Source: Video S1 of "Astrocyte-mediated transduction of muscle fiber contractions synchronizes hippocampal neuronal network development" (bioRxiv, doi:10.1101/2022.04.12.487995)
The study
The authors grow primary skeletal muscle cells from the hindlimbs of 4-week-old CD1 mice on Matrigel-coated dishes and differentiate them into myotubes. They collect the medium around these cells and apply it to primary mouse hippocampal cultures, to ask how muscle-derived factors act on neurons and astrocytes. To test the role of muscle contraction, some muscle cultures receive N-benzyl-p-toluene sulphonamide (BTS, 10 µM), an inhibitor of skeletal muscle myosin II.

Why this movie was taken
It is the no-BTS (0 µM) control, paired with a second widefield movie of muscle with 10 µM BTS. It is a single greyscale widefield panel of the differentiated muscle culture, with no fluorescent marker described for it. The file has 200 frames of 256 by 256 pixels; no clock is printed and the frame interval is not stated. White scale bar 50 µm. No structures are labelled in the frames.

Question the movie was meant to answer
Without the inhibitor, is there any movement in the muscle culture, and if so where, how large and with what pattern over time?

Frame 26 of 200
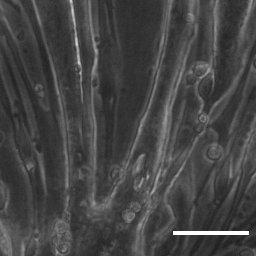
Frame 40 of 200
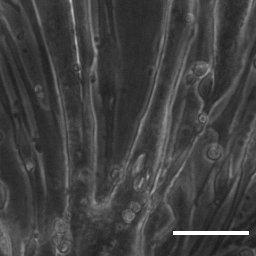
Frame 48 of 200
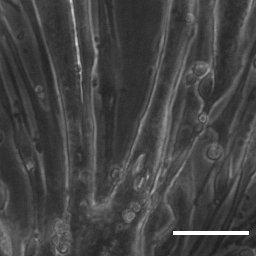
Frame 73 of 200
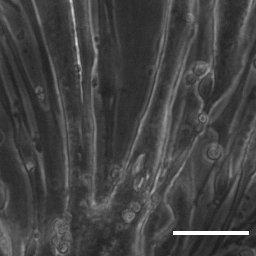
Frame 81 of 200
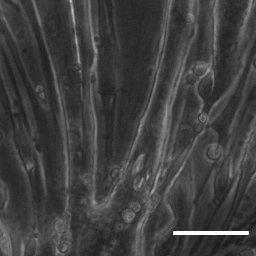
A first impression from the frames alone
Twitch gaps cluster near multiples of about 8 frames, as if a steady pacemaker were skipping beats. The movie shows onsets near frames 16, 40, 65, 81, 90, 109, 124, 132, 149 and 199. My notes called the timing irregular, but the gaps are 24, 25, 16, 9, 19, 15, 8, 17 and 50. They group near 8-9, 15-19, 24-25 and 50, or about 1, 2, 3 and 6 times 8.3 frames. Inference: a subthreshold membrane or calcium oscillation may run continuously and trigger a full twitch only on some cycles. Alternatively, every cycle may fire but conduction or coupling to contraction often fails. The even pull size fits a nearly all-or-none response to each cycle that succeeds. Caution: there are only ten events, the period was chosen after seeing them, onsets are good to about one frame, and the 19-frame gap fits poorly. Chance with a refractory floor near 8 frames remains possible.

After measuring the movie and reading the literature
Irregular muscle twitches: skipped-beat pacemaker not shown
One unit of cultured muscle fibre twitched ten times at irregular gaps that fall loosely near multiples of about 8 frames, but ten twitches in one movie are too few to show a hidden pacemaker, and no movement was seen at the five supposed skipped beats that could be checked.

The tests that would decide this finding cannot be run: one unit gives only ten twitches, and no voltage or calcium was recorded from it. The test that could be run, looking for movement at skipped beats, found none.

The first reader's twitch list is right. All ten onsets of the irregular unit left of the V fall within a frame of it. The nine complete twitches are nearly equal in size (leave-one-out CV 3%).

The field holds two other units. The right arm twitches 18 times every 11 to 12 frames (CV 0.06). A second left-hand unit, overlapping the irregular one but moving differently, twitches 17 times about every 11 frames (CV 0.17). The irregular unit has CV 0.62. No phase locking between it and either neighbour was detected in nine events, but loose coupling would have been missed (power 0.17).

Do the gaps sit on multiples of 8.3 frames? Two of nine miss by a quarter cycle. Against a refractory null with the period search included, the gap test gives p 0.09-0.14 and the common-clock test 0.03-0.04. Other versions favour the pattern more: down to 0.008 for the clock, 0.01-0.05 for lattice distance. None corrects for the idea having come from these same ten twitches. It is a hint.

At the missed beats, an apparent movement (p 0.025) came from the second unit. In the five of nine predicted times that remain testable, the signal was -1.6% to +0.7% of a twitch; an added 5% movement was recovered. Four times are hidden by the second unit's twitches, a coincidence slightly above chance (p 0.038, uncorrected). An oscillation without movement is untested.

The other movies are not fair replicates. Under BTS no twitch-like spikes were seen, where injected shifts were. Calcium gaps in other cells drift, and were not formally tested.

The paper's passages do not discuss beat timing. But Fig 1D's control trace matches six consecutive twitches of this unit (0.28-frame error), so the uneven spacing is very probably already printed. Its bar implies about 20 frames per second, an inference. Fig S3B shows a steadier fibre.

Spontaneous spikes, subthreshold potentials and conduction failure in nerve-free myotubes are known (PMC5095645). Ordinary irregular twitching is most likely (about 75%); a skipping oscillator in this unit is possible at about 13%. The cause is not shown.

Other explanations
1. Hidden oscillation with skipped twitches: about 13%. For: clock p; even twitch size; steady neighbours show that rhythmic drive exists here. Against: gap p about 0.1; no sub-twitch movement; neither neighbour follows the 8.35-frame clock (R 0.09 and 0.06). A purely electrical oscillation is not excluded.
2. A is loosely coupled to B or R: about 8%. For: B overlaps A, and B sits on some predicted misses. Against: A's phase in B (R 0.16, p 0.79) and in R (R 0.22, p 0.62) is flat for 9 events; B gaps with and without an A twitch do not differ (10.7 v 11.8, p 0.29). Power is 0.80 for tight locking but only 0.17 for loose, so loose coupling is not excluded.
3. Every cycle fires but conduction or contraction fails: about 3%. Known as a possibility in branching myotubes. Against: no partial movement in A.
4. Frame-timing, splice or drift artefact: about 1%. No duplicate frames; R is near-metronomic through the same frames.

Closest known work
PMC5095645 (opened, passages read) is nearest: nerve-free rat primary myotubes fire spontaneous action potentials and bursts, show subthreshold potentials between spikes, are electrically coupled, and conduction failure at branch points is discussed. Same: spontaneous firing in nerve-free myotubes and candidate mechanisms for failed beats. Differs: rat, electrical, synchrony common, no gap-multiple analysis in the passages read.
PMC4273590 (opened, passages read): fibrillation of denervated muscle arises from spontaneous sodium-channel activity, citing Purves and Sakmann 1974; human ALS myotubes there do not contract spontaneously. No gap analysis seen. From memory only, not read: Purves and Sakmann described regular fibres with membrane oscillation and irregular fibres with discrete depolarisations.
Left as new: only that one mouse culture field holds one irregular and two steadier units, plus an unproven hint of gap multiples. Searches returned no report of twitch gaps at multiples of a base period in cultured myotubes; they cover open titles and abstracts only.

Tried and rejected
- Small left-hand movements as weak beats of A: rejected; they are full twitches of unit B with an uncorrelated movement map.
- First missed-beat test (p 0.025): contaminated by B; nothing remained after exclusion, at the cost of losing 4 of 9 times.
- A check counted 16 B twitches (CV 0.35) because one near frame 43 rose over two frames; added by hand, 17 and CV 0.17, and phases recomputed.
- Lower-body swings at frames 3-8 and 185-197: mainly running-template edge effects; a fixed template shows slow drift.
- The weak event at 199 is edge-biased; with a fixed template the fibre moves fully.
- Quiet signal folded at 8.35 frames: p 0.16.
- Cannot be run on these files: long-record gap distribution, and voltage or calcium in the same unit.

